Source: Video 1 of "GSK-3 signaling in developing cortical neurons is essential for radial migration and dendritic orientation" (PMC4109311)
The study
The authors delete the kinase genes Gsk3a and Gsk3b in newly born excitatory neurons of the mouse cerebral cortex and examine the position and shape of the cells.

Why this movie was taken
It is the control for live imaging of slices in which neurons lack GSK-3. Plasmid was injected into the lateral ventricles of E15.5 embryos and electroporated; brains were cut into 250 µm slices, cultured for 3 days and filmed by confocal microscopy. The red cells are most likely those expressing the control plasmid pCAG-dsRED, without Cre; red fills the cell body and processes. The exact control genotype is not clear (the text and a figure legend differ). Single panel, merged z-stacks (about 40 µm deep on average). The printed clock runs from 0 to about 21 h 56 min over 90 frames, about 15 min per frame; the caption instead says every 45 min for 20 h. No scale bar; slice surfaces and layers are not labelled.

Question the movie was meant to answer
What do labelled control neurons do in the slice over this period, in position and in shape?

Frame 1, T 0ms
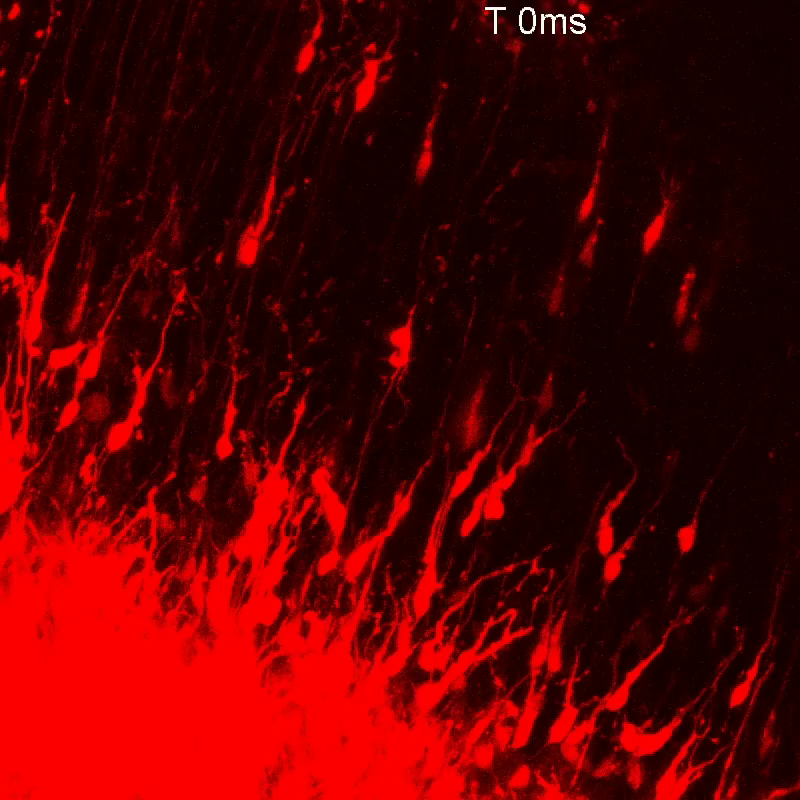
Excitatory neurons of the cortex are born from radial glia along the ventricle, pass through a multipolar stage in the subventricular and intermediate zones, then become bipolar and climb radial glial fibres toward the pia. In other studies, such a neuron extends a leading process, its centrosome moves forward into a swelling, and dynein and actomyosin bring the nucleus up behind, so the soma advances in jumps. GSK-3 phosphorylates microtubule regulators such as doublecortin and CRMP2, making it a plausible controller of this cycle; these control neurons, presumably with GSK-3 intact, set the baseline for speed and shape.

After three days in culture, the labelled cohort is caught in mid-journey. The saturated mass is probably the germinal and intermediate zones, where labelled cells and processes are too crowded to resolve. From its edge, neurons are entering sparser tissue, probably the cortical plate, with spindle-shaped somata and a single thick leading process, sometimes branched at the tip, nearly all pointing away from the mass. That shared polarity suggests the pia lies in that direction. A few cells are already far ahead, some trailing a thin process that may be the early axon. Faint parallel fibres in the outer tissue are probably radial glial processes. One frame cannot show which cells are moving.

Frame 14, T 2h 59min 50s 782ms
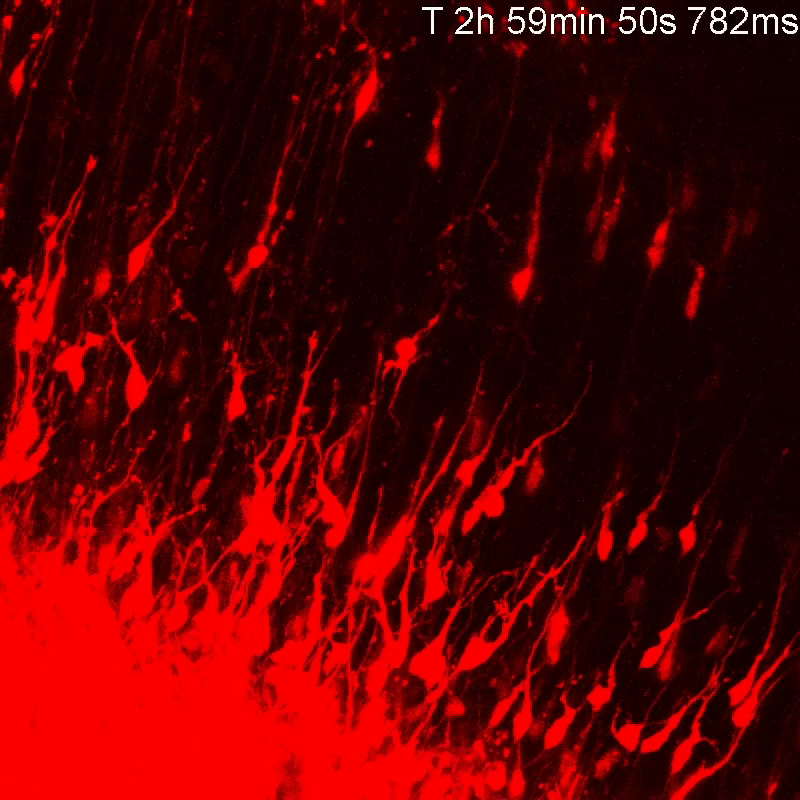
The labelled neurons are migrating, but not in step. One faint neuron in the sparse zone travels roughly three to four soma lengths outward and comes into sharp view behind a long leading process, and another near the mass covers a shorter distance, then slows by the end. Several others, including a branched cell midway out and some of the farthest, barely shift, so a neighbour's advance cannot be slice drift. Their stillness could be a pause or arrival.

Nearer the mass, one soma first stays almost put, then moves up into its shortening process while a side branch becomes the main leading process and the old one thins to remnants. In cortical interneurons, branching of this kind lets cells sense cues and set their direction (PMC7642122); whether these excitatory neurons steer the same way is a guess. Microtubules probably stabilise in the favoured branch, while dynein and actomyosin advance the nucleus. At the border, more neurons extend branched, outward-pointing processes, suggesting that the crowded zone is still feeding migrants into the plate.

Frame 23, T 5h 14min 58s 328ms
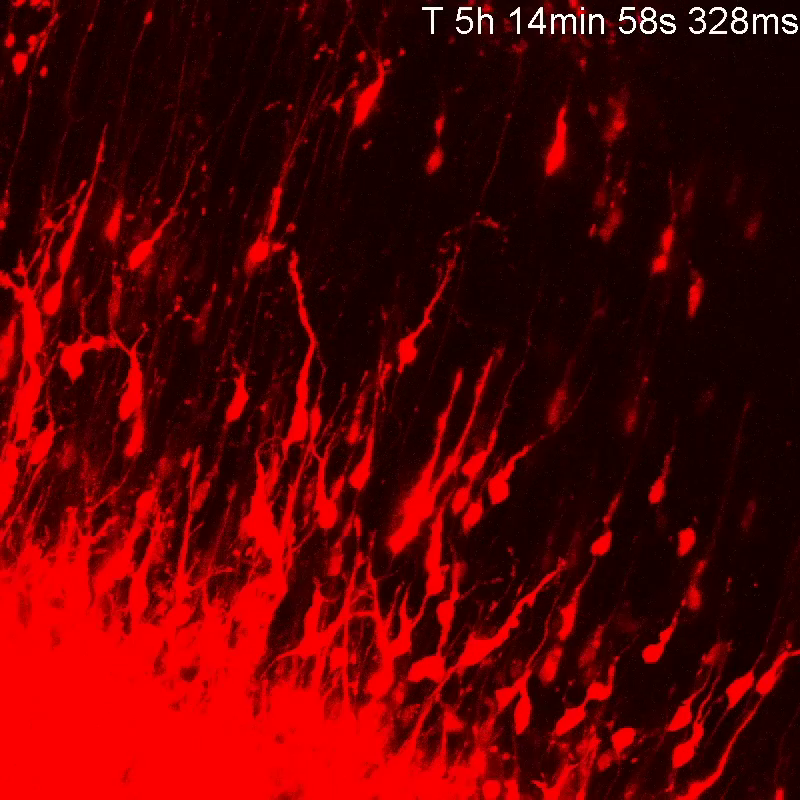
The neurons' leading processes and somata advance partly independently, as expected of the two-stroke cycle. The faint neuron that came into view earlier keeps running through the sparse zone: its soma moves another three to four lengths toward the probable pia, advancing in every new image, so it has covered about eight soma lengths since 0 h. Its tip soon holds nearly still while the soma climbs into a shortening process, and its steps become smaller. The branched neuron midway out does the reverse: its soma stays put while its leading process lengthens and thickens, with fewer side branches. Near the mass, another soma emerges from a crowded cluster while its long process keeps growing ahead.

One of three neighbouring neurons waits about 90 minutes, then advances more than a soma length within 45 minutes, so stillness can be a pause. Dynein and actomyosin probably power such steps once the tip has adhered. The farthest neurons hardly move and may have arrived. Images are renewed only every 45 minutes, so shorter jumps are hidden.

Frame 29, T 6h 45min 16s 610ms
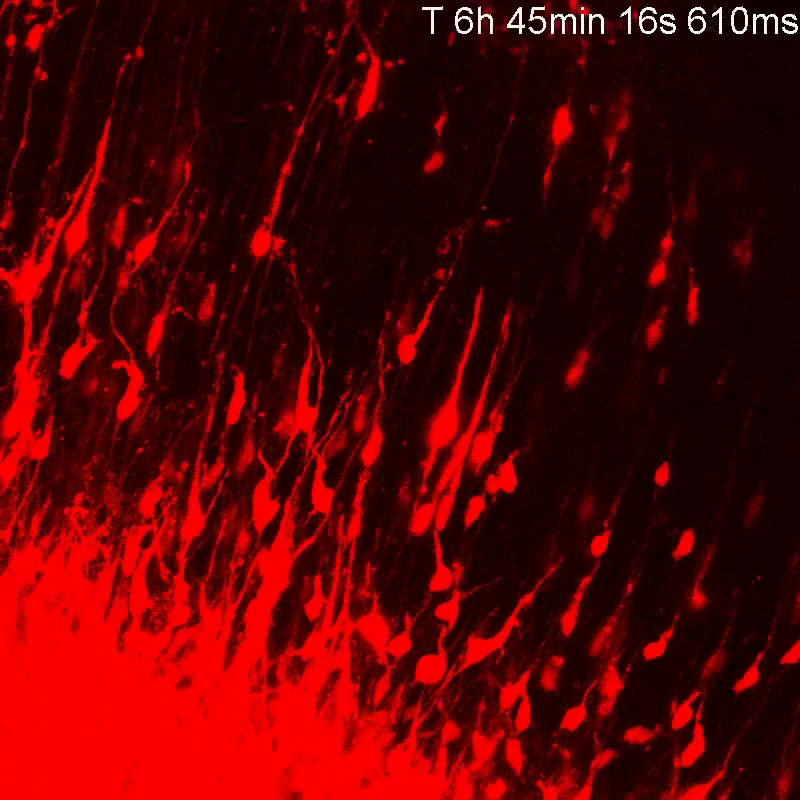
The neurons continue their stop-and-go climb, and one long run comes to a halt. The sparse-zone neuron that has been advancing since 0 h, now among the farthest cells, moves its soma by less than one length, nearly all of it in the first 45 minutes, and then hardly at all. It ends with little visible process ahead and a thin tail behind, so its soma has climbed into the process that led it. With no long process left ahead, it may have to regrow one before the nucleus can move again, or it may have arrived.

Near the mass, the clumped neurons separate: tips extend first, then one soma advances about two lengths, mainly after 6 h, while its neighbours lag. Closely spaced cells therefore step on their own schedules, which argues for timing set largely within each neuron.

Extension does not guarantee a step. Another neuron's long, thick leading process thins sharply after 6 h while its soma stays put, perhaps through microtubule loss and partial withdrawal.

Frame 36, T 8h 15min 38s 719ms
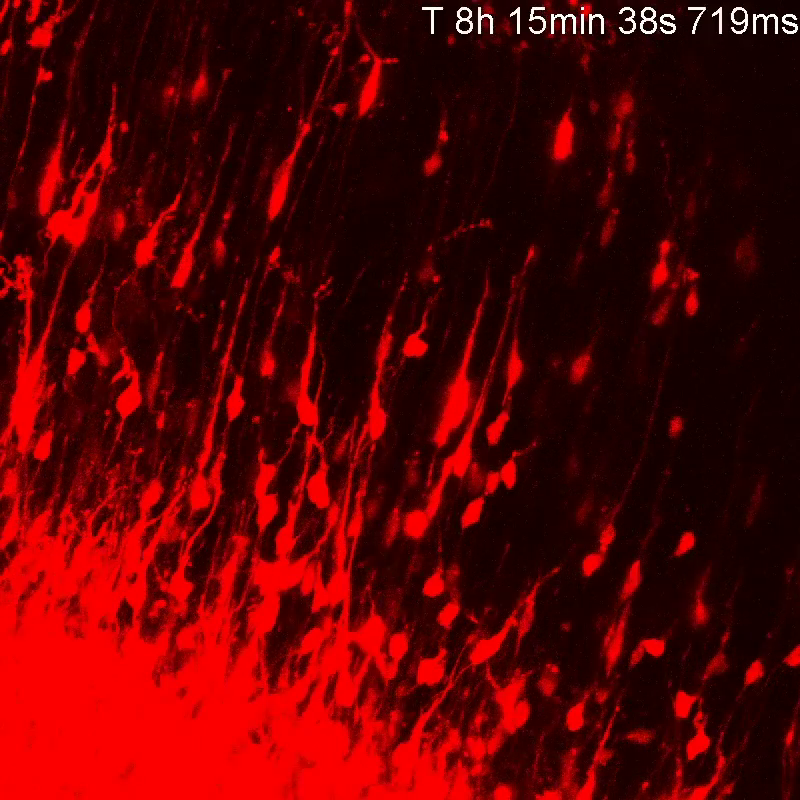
The neurons complete some delayed steps while others dismantle their leading processes. One outer neuron has held its soma almost in place since 0 h behind a long leading process. At 7 h 30 min that process widens ahead of the soma, beyond a narrow neck; by 8 h 15 min the soma, now a spindle, occupies that place, a little over one length outward. In locomoting cortical neurons a dilation forms in the proximal leading process, then the nucleus elongates and moves into it (PMC5532600). The order seen here fits that cycle, although this label does not show the nucleus, and dynein pull and actomyosin contraction remain inferred. The fragments beside its old site lie on the thinning process of a neuron nearer the mass, so they need not be its own.

Several neurons do the opposite. The branched neuron midway out shortens its process to a branched stub, and one nearer the mass loses its long curved process, yet neither soma advances. These may be failed explorations before repolarisation, although terminal arrest or poor health is possible.

The far neuron that halted has lost its tail and again shows a short outward tip, perhaps resetting for another cycle.

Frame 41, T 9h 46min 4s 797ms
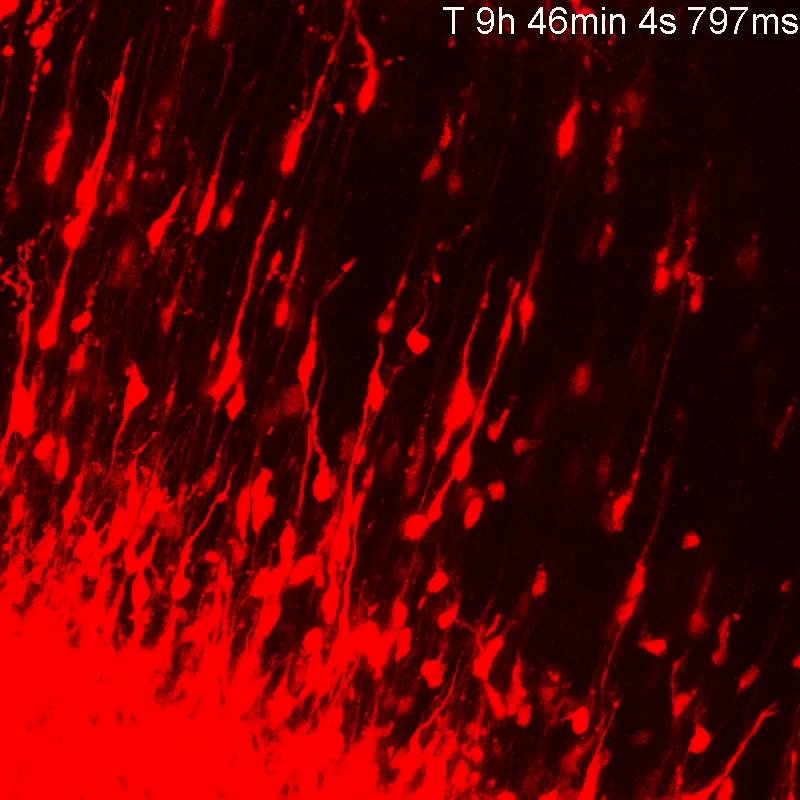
Several neurons advance their somata in this interval, each at its own time. One near the crowded border, with a long leading process, moves its soma about two lengths by 9 h, then about one more by 9 h 46 min. Its tip extends again during this slower phase, so process growth and soma movement can overlap. This fits nuclear pulling while the tip explores new substrate; dynein and actomyosin remain inferred.

A nearby midway neuron instead bends its tip outward while its soma waits until 9 h, then advances about one length. Two neurons farther along the border move roughly one to two lengths behind long processes, mostly before 9 h. In the sparse tissue, a branched cluster resolves into spindle-shaped somata in line with an outward process, probably favouring one branch.

Readiness still varies: another border neuron withdraws its oblique process to short branches while its soma stays put, and the neuron with the branched stub trims it without advancing.

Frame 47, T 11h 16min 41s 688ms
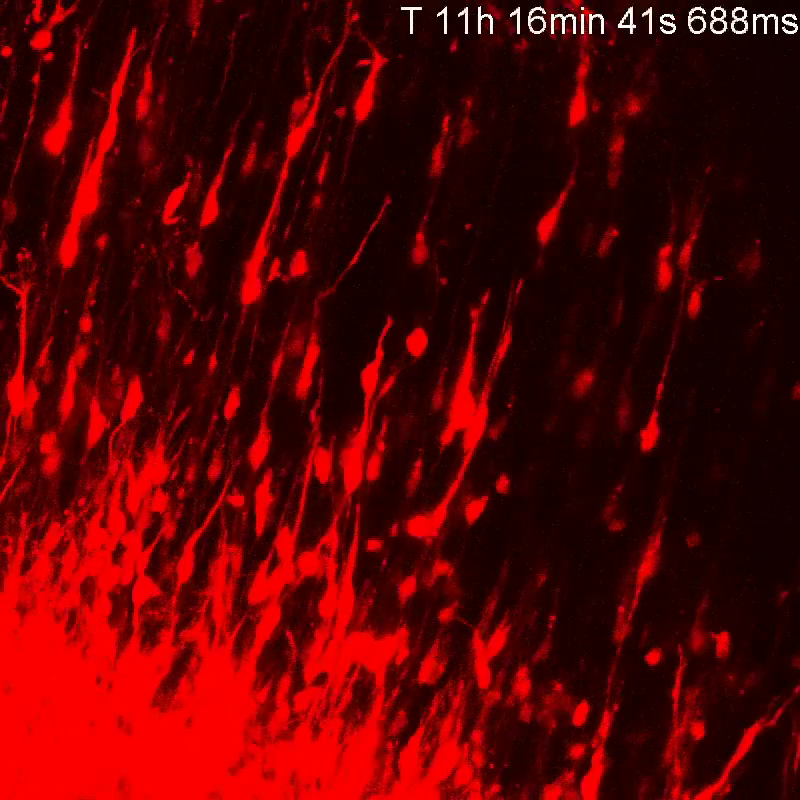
The neurons still advance out of step, but several take successive steps without a long pause. The neuron that began its run near the border moves its soma a little over one length by 10 h 31 min and nearly another by 11 h 16 min. Its rear looked broad and irregular at 9 h 46 min partly because a stationary neighbour lay beside it; that cell is left behind, so the rounder shape cannot be read as rear contraction. Two neurons in the sparser tissue advance similarly in both halves of the interval. Radial travel therefore includes near-continuous runs as well as waits, although 45-minute sampling could merge smaller jumps.

The midway neuron with the bent tip does the opposite: its process lengthens rapidly by 10 h 31 min, then slows, while its soma stays put. Its microtubules probably extended with the process, but nuclear pulling has not followed. The far neuron that seemed to be resetting, its soma still since about 6 h 45 min, now extends its process and steps again after 10 h 31 min, supporting a repeating cycle. By contrast, the once-branched midway cell has lost its thin processes and become round without advancing, and two isolated process-poor neurons along the lateral border shrink in place. Arrest, poor health or movement out of the imaged depth could explain them.

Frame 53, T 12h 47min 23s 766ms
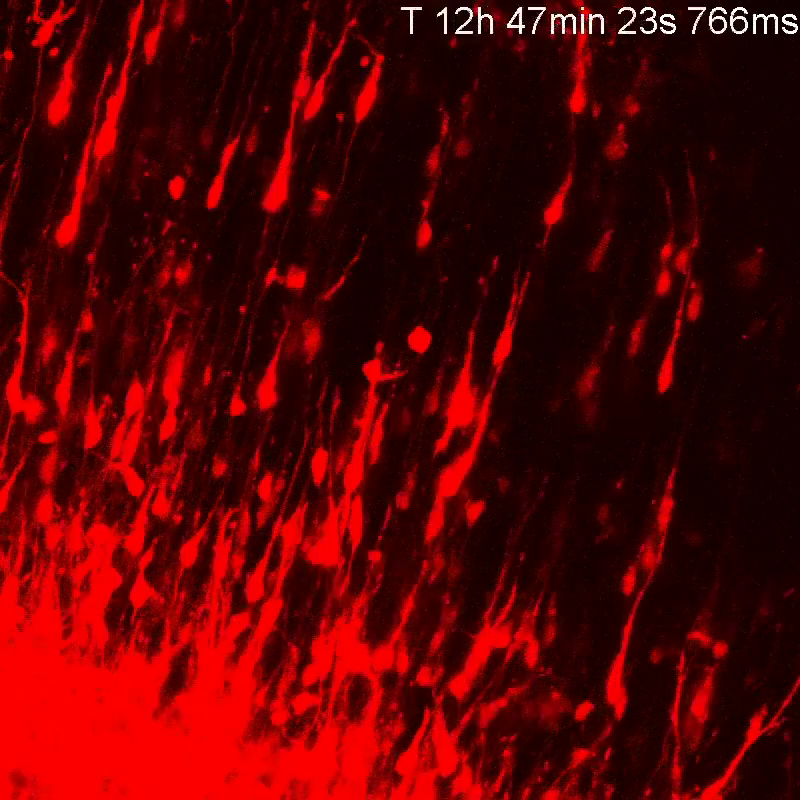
The neurons keep up their outward run, with individual tempos still differing. The midway neuron with the very long leading process moves its soma about one length by 12 h 2 min and more by 12 h 47 min, while its process shortens ahead of it. A neuron climbing from the lateral edge of the crowded zone also advances in both halves. Another nearer the border covers most of its step early, then nearly stops. Dynein pulling on leading-process microtubules probably sustains the runs, with pauses when traction or coupling to the nucleus lapses.

The bent-tip neuron supplies the counterexample: its long process persists to 12 h 2 min, then is reduced to a shorter distal piece while the soma fades and blurs, perhaps by moving in depth. A neighbour replaces its outward process with a stub and side branch, its soma barely moving. The round cell beside it also stays put, and a hooked cell rounds up, perhaps from stress. Several of the farthest neurons scarcely advance, consistent with arrival or another pause.

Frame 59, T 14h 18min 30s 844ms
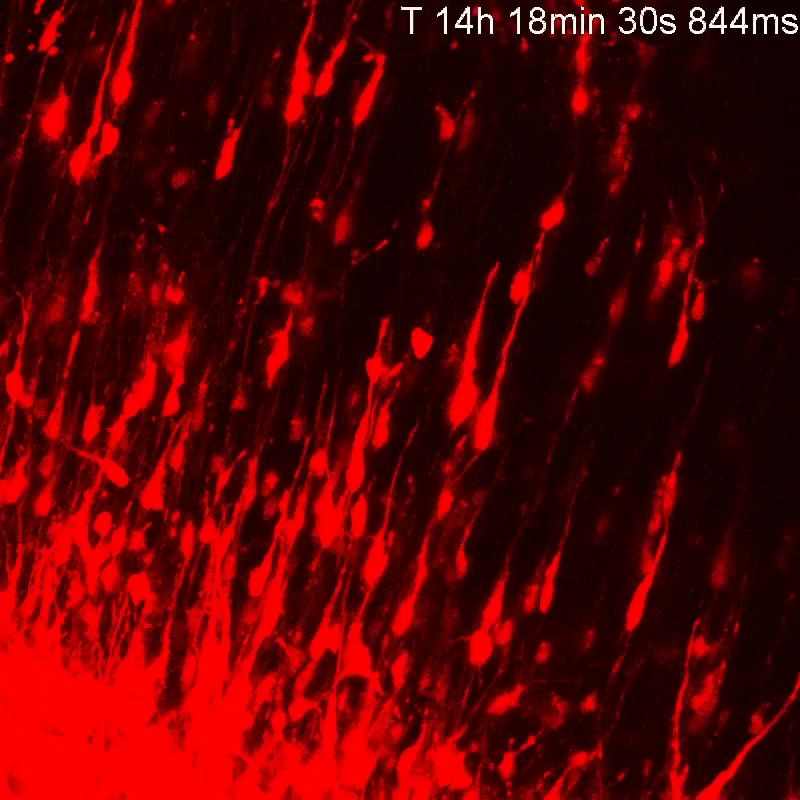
The neurons keep climbing, and the outermost ones change pace. One far neuron, which had only crept forward by about a quarter of a soma length per image, moves its soma more than one length by 13 h 33 min and less afterwards, so its near-stillness was not arrival. The neuron that has run almost continuously since near the border gains nearly two lengths by 13 h 33 min, then less than one as it joins the outermost cells; it may be nearing its destination or starting a pause. Others at similar depth stay put, so arrival remains possible for them. The neuron climbing from the lateral edge advances about one length in each half, suggesting sustained coupling between nucleus and leading process.

The midway neurons occupy different phases: one keeps its soma still as its process lengthens and thickens, while its close neighbour moves its soma into an already long process. At the border, several new spindle-shaped neurons separate from the crowd with single outward processes, so supply to the plate continues.

The stub-bearing neuron re-extends its outward process without advancing, probably an attempt to repolarise. The bent-tip neuron's remaining distal piece breaks into beads, favouring degeneration of that process over simple withdrawal.

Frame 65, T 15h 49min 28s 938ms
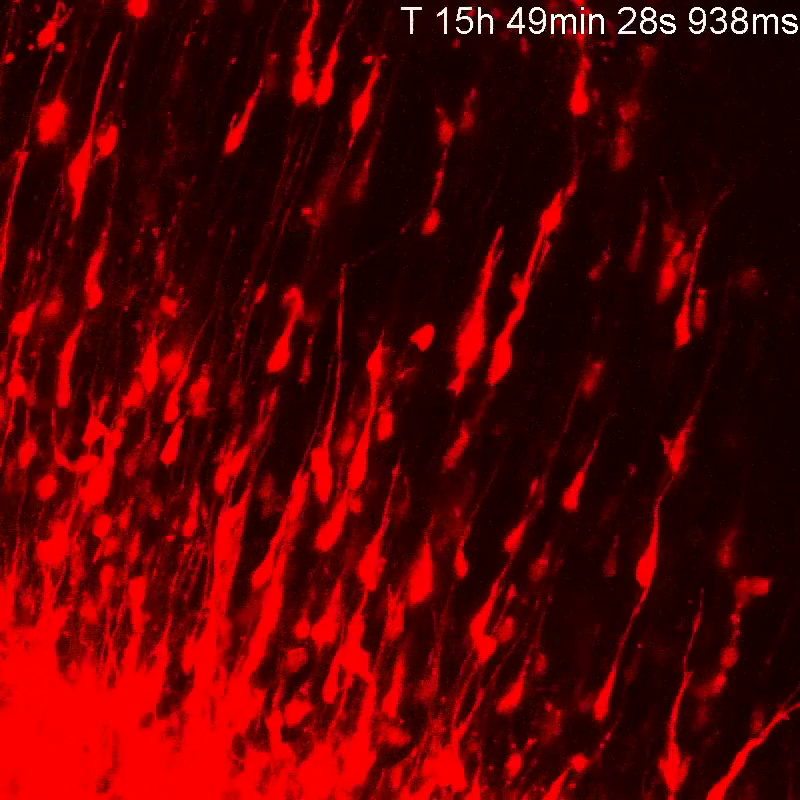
The neurons turn waits into steps. Of the close midway pair, the one whose soma had waited behind a lengthening process now advances one to two soma lengths, with a short tail behind; its neighbour moves about as far, in both halves of the interval. This supports the cycle of process first, nucleus after, probably by dynein pull and rear actomyosin. The neuron from the lateral edge gains another length or so, and another spindle-shaped neuron now follows in line below it, perhaps along a shared radial fibre.

At the border, one neuron shows a very long outward process by 15 h 4 min, then its soma separates from the cluster. A faint beaded line continues from that process's tip where the bent-tip fragments lay, so my degeneration reading is less secure: they may be part of a thin process. A nearby neuron shortens its process without advancing. Several far cells and the rounded cell barely move, leaving arrest and pause unresolved.

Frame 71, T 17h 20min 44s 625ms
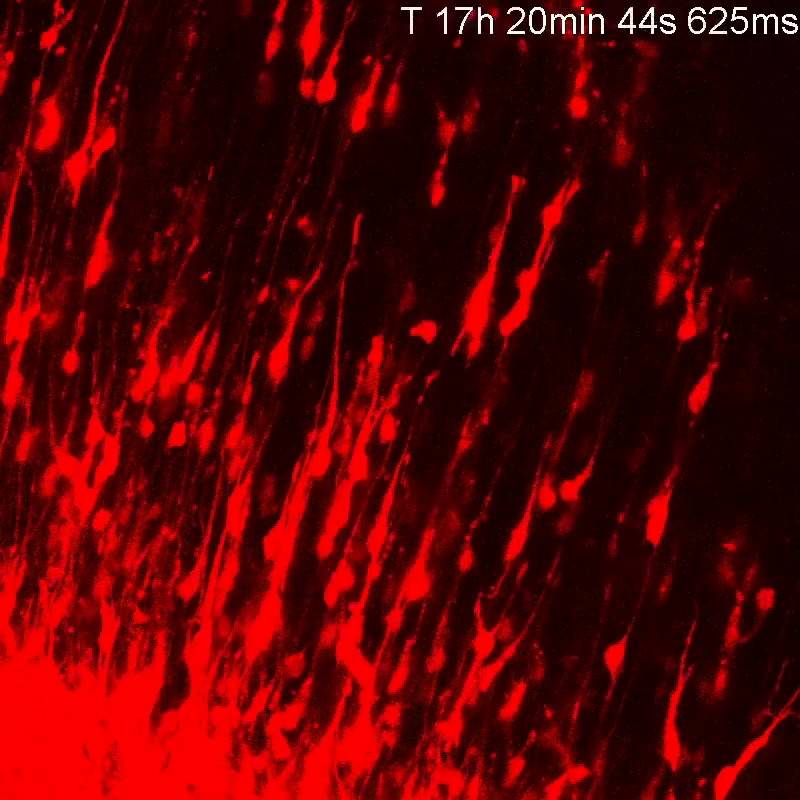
The neurons continue to alternate process growth with soma advance, and one of the midway pair shows the alternation plainly. Its soma climbs more than half a length by 16 h 35 min while its tip holds still; the soma then stops and the tip extends by about a soma length. That order fits a nucleus pulled toward an anchored process, which then regrows, probably by dynein with actomyosin. Beside it, the other soma climbs about a length by 16 h 35 min, then halts just behind two labelled neurons that have stood in line ahead of it. Its tip cannot be separated from theirs, so it may be queuing on a shared route as well as pausing in its own cycle.

Near the border, the very-long-process neuron extends its thickened tip through both halves while its soma hardly moves. That tip grows outward, away from the beaded sideways line, which has vanished; this weakens my suggestion that the fragments belonged to this process, though a pruned side branch is possible. A neighbour does most of its soma advance after 16 h 35 min, behind an already extended process.

Toward the lateral edge, three neurons in file each advance about one soma length, keeping their order, consistent with a shared radial route. The rounded cell stays put, and one far neuron's process thins and beads without a comparable step, perhaps through arrest or stress.

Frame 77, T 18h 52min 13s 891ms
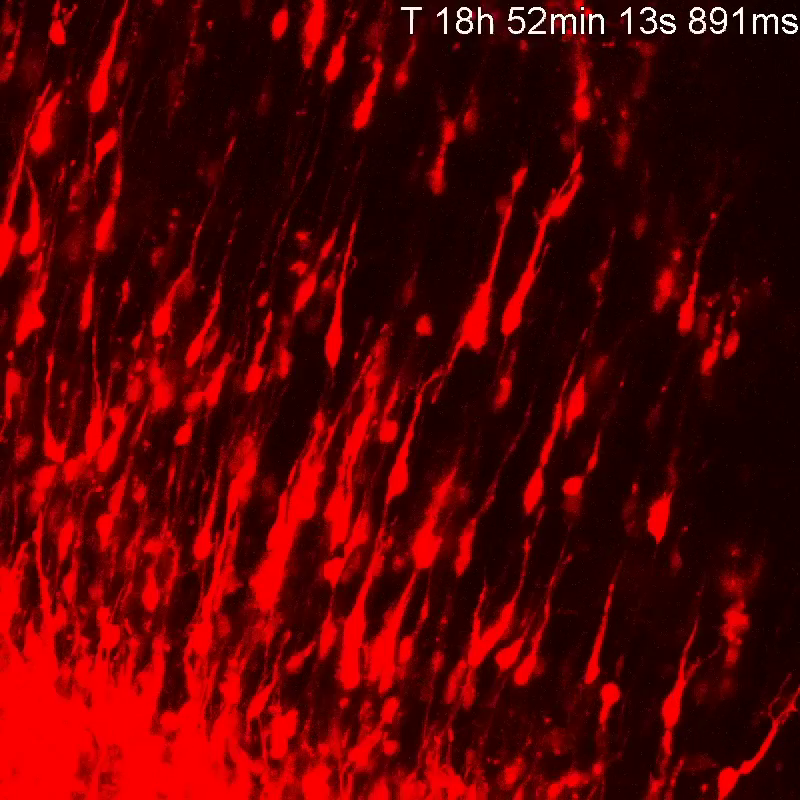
The neurons complete some delayed nuclear steps while others stall or slip back. The very-long-process neuron advances its soma about one length by 18 h 6 min and still farther by 18 h 52 min, between two and three lengths in all, while its tip stays almost fixed and its process shortens to a spindle's tapering front. This is the payoff of the long extension: the anchored process probably gives dynein a microtubule track, with actomyosin adding contraction. A neighbour near the border likewise waits until after 18 h 6 min, then advances behind a long process, whereas a midway neuron gains ground in both halves.

The prominent midway pair now barely moves, so even a recent steady run was followed by a pause; a hooked side branch appears briefly at the neuron lined up ahead of one of them. The lateral file also loses its common pace: the foremost neuron advances early and stops, the middle one holds, and the last one's soma slides back by about a length, rounding up above its trailing process. A lapse in traction or in coupling to the leading process could allow this, although another cell moving into its place cannot be excluded. A shared route does not synchronise stepping.

At the border, a V-shaped profile resolves into two parallel spindle-shaped neurons, so it was probably two overlapping cells. The rounded cell shrinks in place, favouring arrest or poor health.

